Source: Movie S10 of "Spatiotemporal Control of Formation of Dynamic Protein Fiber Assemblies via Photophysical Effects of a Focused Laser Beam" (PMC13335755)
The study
The authors focus a continuous near-infrared (1064 nm) laser at the air/solution interface of droplets of purified porcine tubulin, with or without the motor protein kinesin and its fuel ATP, and film what happens during and after irradiation. There are no cells.

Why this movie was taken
It tests scanned patterns instead of a single laser spot. The beam was scanned at the top surface of a droplet along two parallel lines, each 25 µm long and 25 µm apart. The solution held unlabelled tubulin (20 µM) and GFP-fused kinesin (150 nM), here without ATP; a separate movie has ATP. Single grey panel: transmitted light, no fluorescence. Broad stripes across the field present before irradiation are probably optical fringe noise. The printed clock, apparently min:s, runs from -00:30 to 07:38, about 4.4 s per frame; the laser starts at 00:00 and stops at 300 s according to the figure legend (the methods say 210 s of scanning). No scale bar is visible.

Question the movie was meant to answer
What, if anything, changes in the solution at and around the two scanned lines during and after irradiation, and how is it arranged?

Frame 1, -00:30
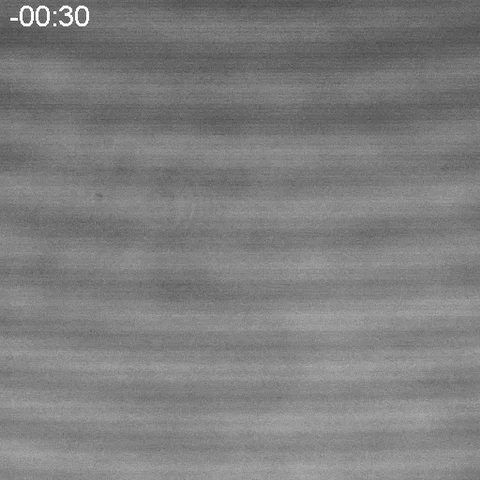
The system is a droplet of purified tubulin, αβ-heterodimers about 8 nm long that, when they carry GTP and are warm enough, join end to end and side by side into hollow 25 nm microtubules. Mixed in is GFP-kinesin, a motor that normally steps along microtubules by hydrolysing ATP. Without ATP it cannot walk, and nucleotide-free kinesin heads are known to grip the microtubule lattice tightly, so here it could act at most as a binder or, if multivalent, a crosslinker.

The experiment asks whether a focused near-infrared beam can concentrate or assemble these proteins at the air/solution interface, and whether the product follows the two scanned lines. The beam could gather protein by optical force, and water absorbing at 1064 nm also warms, which could favour polymerization, drive flow, or denature protein at the surface.

Thirty seconds before irradiation, the solution shows no lines, fibres or dense patches, only fringe noise and one tiny speck that is probably debris. The protein therefore appears dispersed at this resolution. Contrast comes from refractive index and scattering, so free dimers, and probably isolated microtubules or a thin adsorbed protein layer, would go unseen; the frame excludes only large, dense assemblies.

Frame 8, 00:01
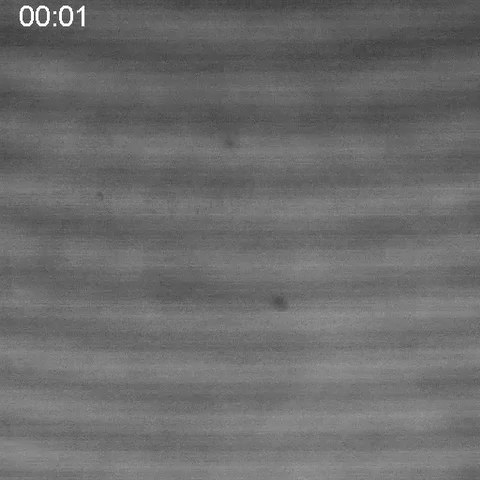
The protein solution stays uniform at this resolution until the beam comes on. About one second into irradiation it shows two small, dark, blurred spots, one on each scanned line; neither was there at -00:04. Timing and placement mark them as responses to the laser, but no continuous line or fibre joins them, so the line pattern has not yet been written into the protein.

One second is probably too short for microtubules to nucleate and grow into something this dense, because spontaneous nucleation from 20 µM tubulin usually takes far longer. In a companion fluorescence movie with the same clock, the GFP-kinesin signal is already brighter at the same two places, so the spots probably show where the beam is now and perhaps some protein gathering there. Direct excitation of GFP by the intense beam could also brighten it, and local heating or surface deformation could darken transmitted light without dense protein. Spots that stay and grow would favour accumulation; spots that shift along the lines would favour a passing effect of the beam.

The older speck has barely moved, so there is no sign of strong flow there. The slight overall dimming began before the laser and is not a protein response.

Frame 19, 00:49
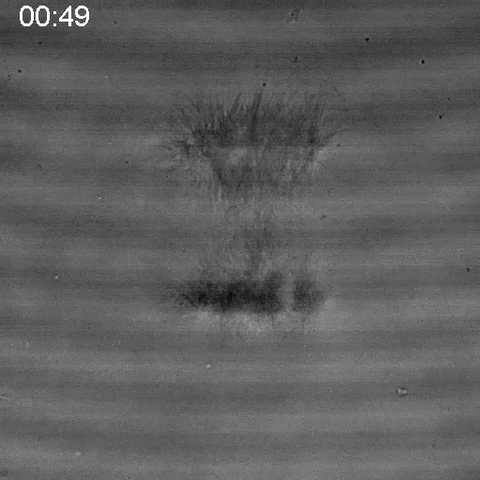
Tubulin now assembles into fibres along both scanned lines, after a lag. For about 20 s the only change is faint shading and a dark spot or smear on each line, at a new place along it in every frame. That is how a scanned beam should look, so the early spots were probably transient effects under the beam, not lasting deposits. Thin straight filaments appear on both lines at 00:23, cross one another by 00:32, and merge into dense mats by 00:49. A lag followed by rapid growth suits nucleation and elongation better than amorphous heat aggregation, which should not produce straight fibres. To be this visible they are probably microtubule bundles. In the companion fluorescence movie, GFP-kinesin brightens steadily over both lines but as a smooth haze that does not outline the fibres, so it is enriched here while crosslinking stays a guess.

Taking the line spacing as 25 µm, bristles reach roughly 6–9 µm from the upper line within 10–25 s. Brain tubulin adds about 3.6 dimers per second per µM at the plus end [PMC4933209], which would give only about 2.7 µm per minute at 20 µM. The beam has therefore probably concentrated or warmed tubulin locally, or filaments are being carried outward. Fibres splay across the upper line, while the lower forms a compact band; faint strands now partly span the gap, outside the scanned path.

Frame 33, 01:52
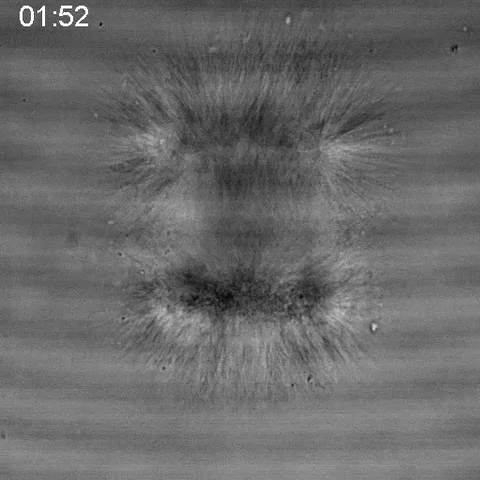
Tubulin assembly is now spreading well outside the scanned lines, and both lines have become dense cores fringed with radiating fibres. The lower line, compact at 00:49, fills the break in its band and sprouts its own bristles, so the earlier contrast between the lines was probably mostly timing or focus. Fibres stand perpendicular along each line, fan out around its ends, and fill the gap more faintly. This suits growth outward from a crowded core into fresh tubulin, though filament polarity is not visible. With no ATP added, the pattern should not need kinesin stepping.

Assuming 25 µm line spacing, both outer fronts advance roughly 10–12 µm in 63 s. That still exceeds typical microtubule elongation at 20 µM, so local enrichment, warming or new nucleation at the edge probably contributes. One particle drifts inward until about 01:29, which weakens my suggestion of outward carriage, although it may lie at another depth. Its slight later retreat could reflect a push from the advancing fringe.

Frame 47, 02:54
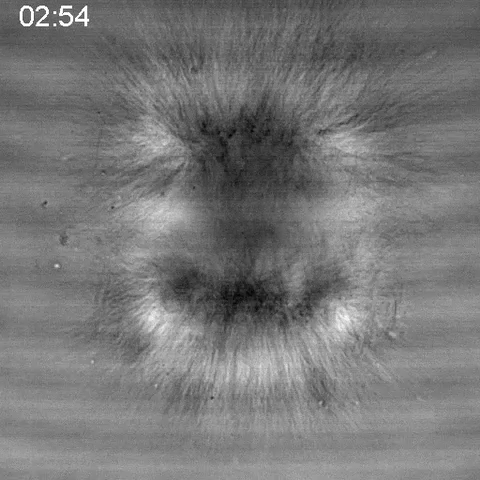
Tubulin assembly continues under the beam, but the outward front is slowing while the inner mat thickens. Assuming 25 µm line spacing, the fringe below the lower line and at both sides gains roughly 3–5 µm in 62 s, about half the earlier advance or less. Fibre texture near the side rims itself moves outward by about 2.5–3.5 µm in that time, so over half of the side advance is existing network being displaced. Below the lower line the texture moves only about 1.2 µm, leaving more room for new growth. What remains, 1–2.5 µm, fits the roughly 2.7 µm per minute expected for brain microtubules in 20 µM tubulin [PMC4933209]; no extra enrichment at the edge is needed now, perhaps because free tubulin there is depleted or the edge is far from the heated core.

Particles at the lower rim move steadily outward by about 3–4 µm, together with the front. This strengthens the idea that the network pushes material as it expands, though outward flow would look similar.

The fibres of the two lines now share one outline, and the gap between them has grown denser, yet the cores stay distinct. The lower core opens a persistent paler cleft, perhaps a local buckling or tear. Dark patches on the upper core come and go, possibly with beam position, so I do not count them as growth.

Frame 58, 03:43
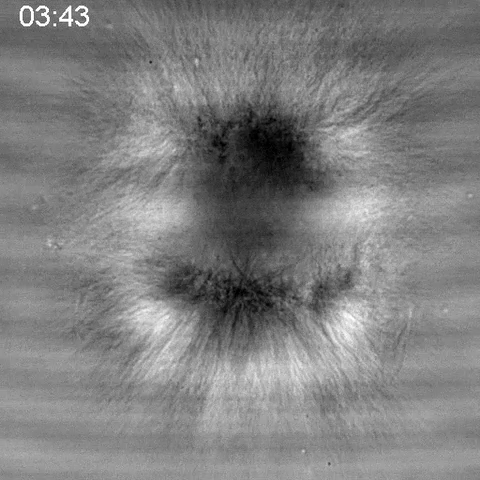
The tubulin network is still spreading at a modest pace, now mainly by displacement, while fibres in the lower core seem to gather into coarser bundles. Assuming 25 µm line spacing, the side fringes gain only about 2–4 µm in 49 s, and fibre texture just inside those rims itself moves out by about 2–3 µm. Most of the side advance is therefore carried material, and tip growth on top of it need only be slow. The lower fringe is too faint for a clear gain; its texture moves about 1 µm outward. Streaks at the right rim and a particle cluster at the left rim move with it, which again suits an expanding network pushing its surroundings, although outward flow would look similar.

At the middle of the lower line, dark strands sharpen gradually from about 03:12 into a star-like convergence, some crossing into the gap. Bundling, perhaps by tightly bound kinesin, could produce this without motor stepping; a slight focus shift could also sharpen it. The cleft persists but partly fills.

The upper core's dark patch still comes and goes, in a rhythm of about 19 s at this frame rate that continues past 210 s. So regular a cycle suits the scanned beam, favouring the legend's 300 s; growth shows no abrupt change at 210 s either.

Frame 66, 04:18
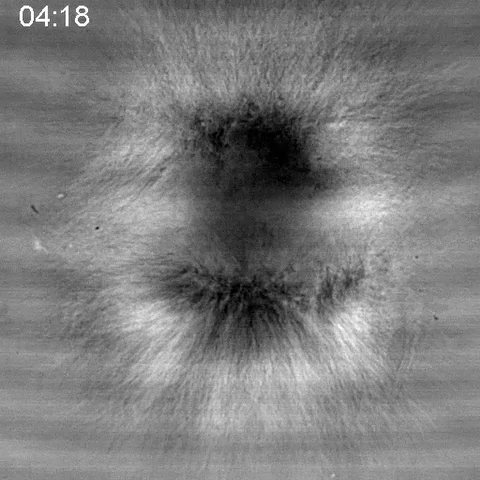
Tubulin fibres are still growing or being pushed outward at a modest pace. Assuming 25 µm line spacing, the particle cluster at the left rim moves out by about 2 µm in 35 s, close to the earlier rate, while the outer fringe is too faint to measure a clear gain. The right-hand block of the lower core also shifts outward by about 0.5–1 µm, and the cleft beside it stays open. Displacement inside the core suggests that the dense network itself is stretching or being pushed, not only adding tubulin at its tips.

The star-like convergence loses its sharp strands between 03:47 and 03:56, just as several specks vanish and others appear. A focus change probably explains this, so I withdraw it as good evidence of progressive bundling; neither bundling nor disassembly can be inferred from it.

The upper core's dark patch keeps its rhythm of about 19 s well after 210 s. The rhythm is what a continuing scan should give, so irradiation is very probably still on.

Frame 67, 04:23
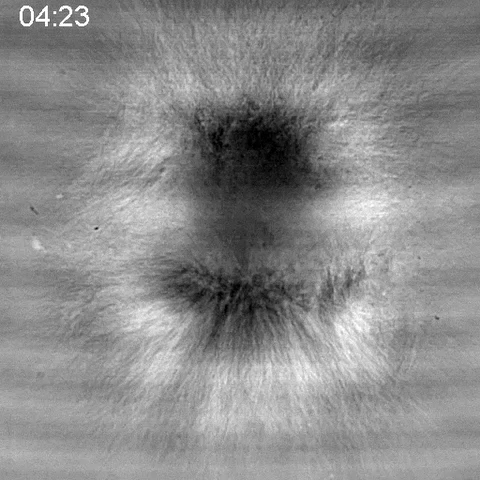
The tubulin network makes no clear structural change in these 4–5 s. Both cores, the radiating fringe and the cleft in the lower core keep their arrangement, so any fibre addition is too slow to resolve in one frame step.

Small particles on both flanks shift outward by about 0.2–0.3 µm, assuming 25 µm line spacing. That is barely measurable, but it matches the earlier pace of about 2 µm in 35 s. Because opposite sides move apart, it fits slow expansion of the network better than uniform drift, although outward flow remains possible.

On the upper core, the darkest shading moves roughly 2 µm from the right part toward the middle, while fibre texture at the left of that core stays in place. The same sideways shift has been recurring about every 19 s. Shading that slides over fixed fibres is unlikely to be protein moving or disassembling; local heating or surface deformation near the scanned beam is a plausible cause. The slightly sharper strands in the lower core could be focus, so I do not read them as renewed bundling.

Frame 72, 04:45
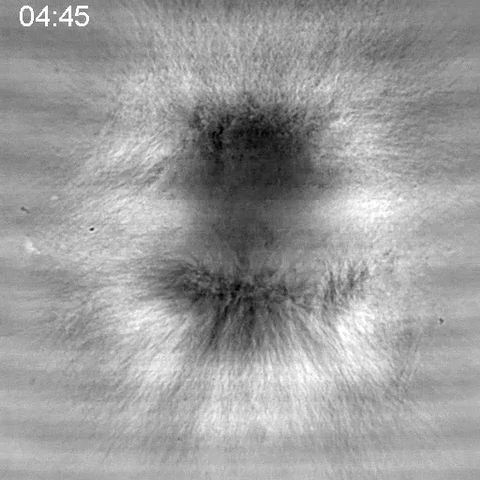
The tubulin network keeps expanding slowly while its two cores stay largely in place. Assuming 25 µm line spacing, particles on both flanks move apart by about 0.7–1.4 µm in 22 s, close to the earlier pace. On the left, particles farther out move more than the speck nearer the network, and the right-hand block of the lower core shifts by only about 0.4 µm. Flow from a central source should usually weaken with distance, so this gradient favours expansion spread through the fringe, probably from tubulin adding to many filaments that push on one another. The particles' depths are unknown, however, and the right-hand particle moves less than those on the left.

The upper core's shading lightens, darkens and lightens again while its fibre texture stays in place, so protein is not being lost and regained there. A faint, darker wedge in the gap persists without growing and narrows toward the middle of the lower core; it may be a thin protein film at the interface. Fibres neither coarsen nor disassemble visibly.

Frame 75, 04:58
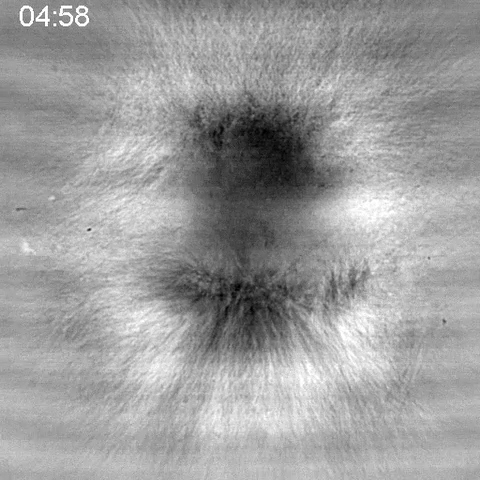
The tubulin network is still spreading slowly as the laser's reported stop at 05:00 approaches, with no visible rearrangement of its fibres. Assuming 25 µm line spacing, particles on both flanks move apart by about 0.4–0.8 µm in 13 s, keeping the earlier pace. The speck nearest the network again moves least and the left rim cluster most, while the right-hand particle now keeps up with most of those on the left. Displacement that grows roughly with distance supports expansion distributed through the fringe, probably as many filaments lengthen and push on one another, although particle depths remain unknown. The dense lower core, with its cleft, barely shifts.

The upper core's darkest shading moves toward its right side from 04:54, while the fibre texture on its left stays in place, so this is not protein transport. It suggests the beam is still heating or deforming the surface. Irradiation's end offers a test: beam-dependent shading should vanish, whereas assembled fibres should remain, at least initially.

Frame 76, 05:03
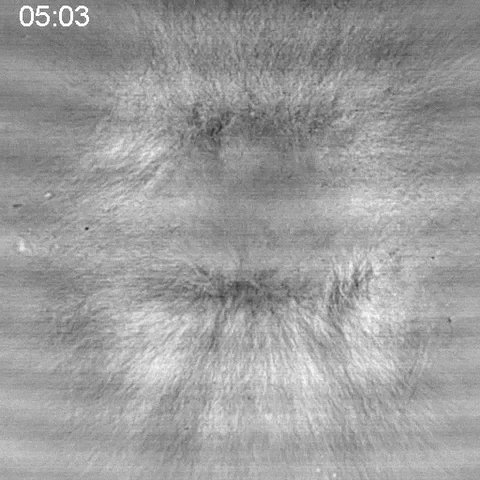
The tubulin network outlasts the beam: radiating fibres and both cores remain, while the broad dark shading over each core vanishes within one frame step. This passes the test set earlier and supports the legend's stop at 300 s. Shading that goes this fast without loss of fibre texture was probably heating or surface deformation, not protein. The wedge in the gap also nearly disappears, so I withdraw my protein-film reading, and darkness alone overstated how dense the cores were.

Particles on both flanks step outward by about 0.3–0.9 µm, assuming 25 µm line spacing, several times the earlier pace, and the right-hand block of the lower core shifts outward too, widening the cleft. Tubulin addition is unlikely to accelerate so abruptly. Losing optical force or heat-driven inward flow could let a compressed network relax, but a vanishing thermal lens could also shift apparent positions. Neither kinesin stepping nor disassembly is needed or seen.

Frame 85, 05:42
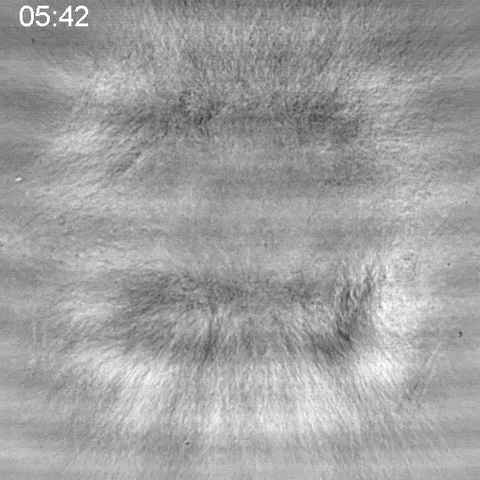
The tubulin network relaxes outward once the beam is off, quickly at first and then more slowly. Assuming 25 µm line spacing, a bright particle at the left rim moves about 1.3 µm in the first 4–5 s, about 2 µm over the next 18 s, and then slows toward its pre-stop pace. It covers roughly 5 µm by 05:42, while particles to the right and below move 2–3 µm. A vanishing thermal lens should not keep shifting positions this long, so that alternative weakens. Decelerating recoil fits a crowded network released from optical force or inward flow, though surface flow as the droplet cools could also contribute.

Both cores loosen: the upper one shifts outward and extends at its ends, and the lower one's convergence of fibres spreads into a broader mat. A dark band appears below the lower core, perhaps from refocusing as the layer changes height, so I do not read it as new protein. Radiating fibres persist, so there is no sign of wholesale disassembly, and without added ATP this spreading should not need kinesin stepping.

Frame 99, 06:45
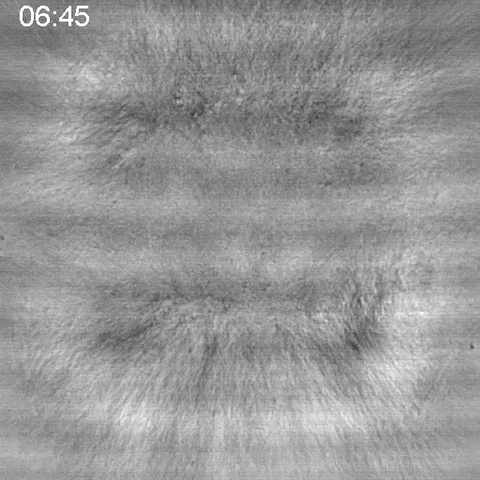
The tubulin network stays assembled more than 100 s after the beam and has moved from fast recoil into slow, steady spreading. Assuming 25 µm line spacing, the right-hand particle moves outward about 2 µm in 63 s, without obvious bursts, and the left-rim particle moves at a similar or slightly faster pace before leaving view. This is close to the pre-stop rate, so the stored compression is probably mostly spent; continued filament growth, residual relaxation or weak flow could drive the rest.

The cores also separate by roughly 2–3 µm, mainly as the lower one shifts outward. Its dark lower band breaks into distinct strands: an oblique one sharpens gradually at the left, while another lengthens outward near the middle. Progressive sharpening suggests fibres gathering or folding as the mat stretches, although focus could contribute. Kinesin need not be holding them: in the companion fluorescence movie the GFP-kinesin signal spreads after the stop and has largely faded by now, through dispersal and perhaps bleaching. The fringe and gap lose their broad bright-and-dark shading, probably from thinning or defocus, but the fine radial fibre texture keeps its contrast, so there is no sign of appreciable disassembly.

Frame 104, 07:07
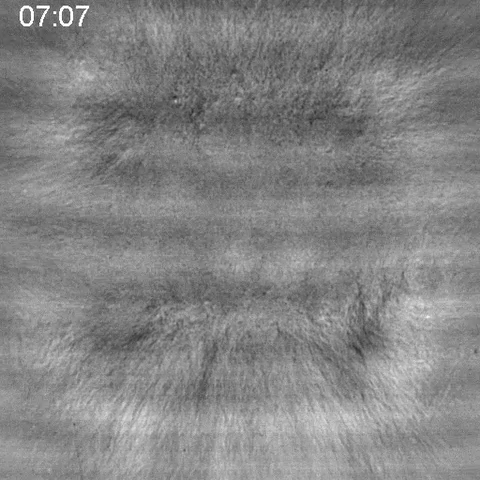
The tubulin network keeps spreading slowly and holds together about two minutes after the beam stopped. Assuming 25 µm line spacing, the right-hand particle moves outward by about 0.7 µm in 22 s, matching the pace since the fast recoil ended, and the dark right-hand block of the lower core shifts outward by about 0.9 µm. Both cores stretch along their length, their ends moving apart, while the distance between them grows by about 0.6 µm. Only the lower core moves in that direction, but a common drift of about 0.3 µm would produce this, so it does not show that the spreading is uneven.

The strand near the middle of the lower mat darkens in its outer part, and another becomes clearer toward the lower right. Both follow the radial fibre direction, so they are probably fibres aligning or folding together as the mat stretches. The outer end of the middle strand gains no more than the mat itself carries it, so it need not be growing. The oblique left strand keeps its place with only a changing dark patch, so its gathering seems to have stalled.

Fringe fibres remain at least as distinct as before, which again speaks against disassembly; small focus changes could still hide slow loss.

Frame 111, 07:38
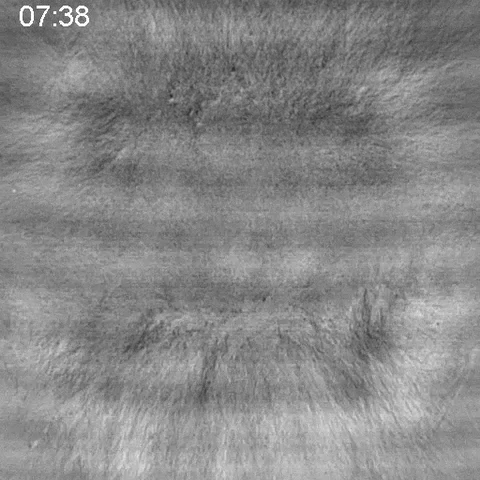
The tubulin network is still intact 158 s after the beam's reported stop, and it is spreading only slowly. Taking line spacing as 25 µm, the right-hand block of the lower core moves outward by about 1 µm in 31 s and a speck in the upper core moves sideways by about 0.5 µm, with no sudden step.

The middle strand no longer clearly lengthens. The lower-right strand becomes more diffuse, while the dark area around the oblique left strand gradually fades, leaving a narrower strand. My reading of continued gathering in these strands is therefore weakened; stretching or a small height change fits as well.

Brain microtubules that lose their growing caps shorten at about 40 µm per minute [PMC4933209], so these fibres should long be gone if growth conditions had failed. Their persistence suggests that free tubulin remains sufficient or that something stabilizes the lattice. Surface-bound kinesin without ATP can do that in other assays [PMC3921467], but in the companion fluorescence movie the GFP-kinesin signal has nearly vanished here while the fibres remain. That weakens the idea, although bleaching or a few dim bound motors could mislead. Slow loss below this resolution cannot be excluded. Overall, the two lines produced separate cores sharing a radial fringe, assembled without added ATP.

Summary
Tubulin dimers can join into microtubules when GTP, warmth and concentration allow, and kinesin without ATP can grip microtubules but not walk. At -00:30 the solution showed no large assemblies. Once the beam came on, a dark spot on each line, shifting from frame to frame, marked the scan. After about 20 s, straight fibres appeared on both lines at 00:23 and formed dense mats by 00:49. They are probably microtubule bundles that the beam favoured by concentrating or warming tubulin. By 01:52 bristles radiated from both lines; by 02:54 they shared one outline, and the front was slowing, perhaps as local tubulin ran low. From then until the stop, the side rims advanced largely because the network itself was moving outward, as if it swelled and pushed its surroundings. By 05:03 the cores' broad dark shading, which had cycled about every 19 s, had vanished while the fibres stayed, so much of that darkness was probably a heating or surface effect of the beam. The network then sprang outward, quickly at first, and slowed by 06:45. At 07:38 it was spread and fainter but still fibrous, with both cores recognizable.

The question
The movie answers this partly. It clearly shows where and when assembly occurs: uniform solution at -00:30, fibres on both lines from 00:23, and by 02:54 two cores within a shared radial fringe. Fibres point outward along the outer sides and fan around the line ends, while the gap holds fainter material. The pattern therefore guides assembly, but the product spreads well beyond the lines. After irradiation, shading disappears (05:03), the network expands (05:42) and the fibres persist (07:38). Transmitted light cannot prove that the fibres are microtubules, locate kinesin, show polarity or separate heating from optical force. A companion fluorescence movie, whose clock and early spots match this one, shows GFP-kinesin gathering as a haze over both lines, then spreading and fading after the stop. Without a kinesin-free comparison, kinesin's role remains open.

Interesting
1. The network recoils outward after 05:00, at first about four to five times faster than before the stop, slowing within about 40 s. It may be releasing compression from optical force or inward flow. I am fairly sure of the movement and moderately sure of the cause; surface flow during cooling could contribute. The companion recording with ATP also spreads after its stop, so the lack of ATP is not what allows it. Tracers at known depths, with stepped laser power, would separate these.

2. Fibres persist at least 158 s after the stop, although unprotected brain microtubules shorten at about 40 µm per minute [PMC4933209]. Tubulin may remain above the level needed for growth. Kinesin without ATP can stabilize the lattice [PMC3921467], but its fluorescence fades here while the fibres stay, which weakens that idea without excluding a few bound or bleached motors. Persistence is clear, its cause a guess. Diluting the droplet afterwards, cooling it and omitting kinesin would test this.

3. Early bristles advance faster than the roughly 2.7 µm per minute expected for brain microtubules in 20 µM tubulin, then slow. Enriched or warmed tubulin, or nucleation at the front, could explain the early speed; later, much of the side advance is displacement rather than tip growth. I am moderately sure, because the scale relies on the assumed line spacing. Labelled tubulin with bleached marks, plus local temperature measurement, would distinguish tip growth from transport.

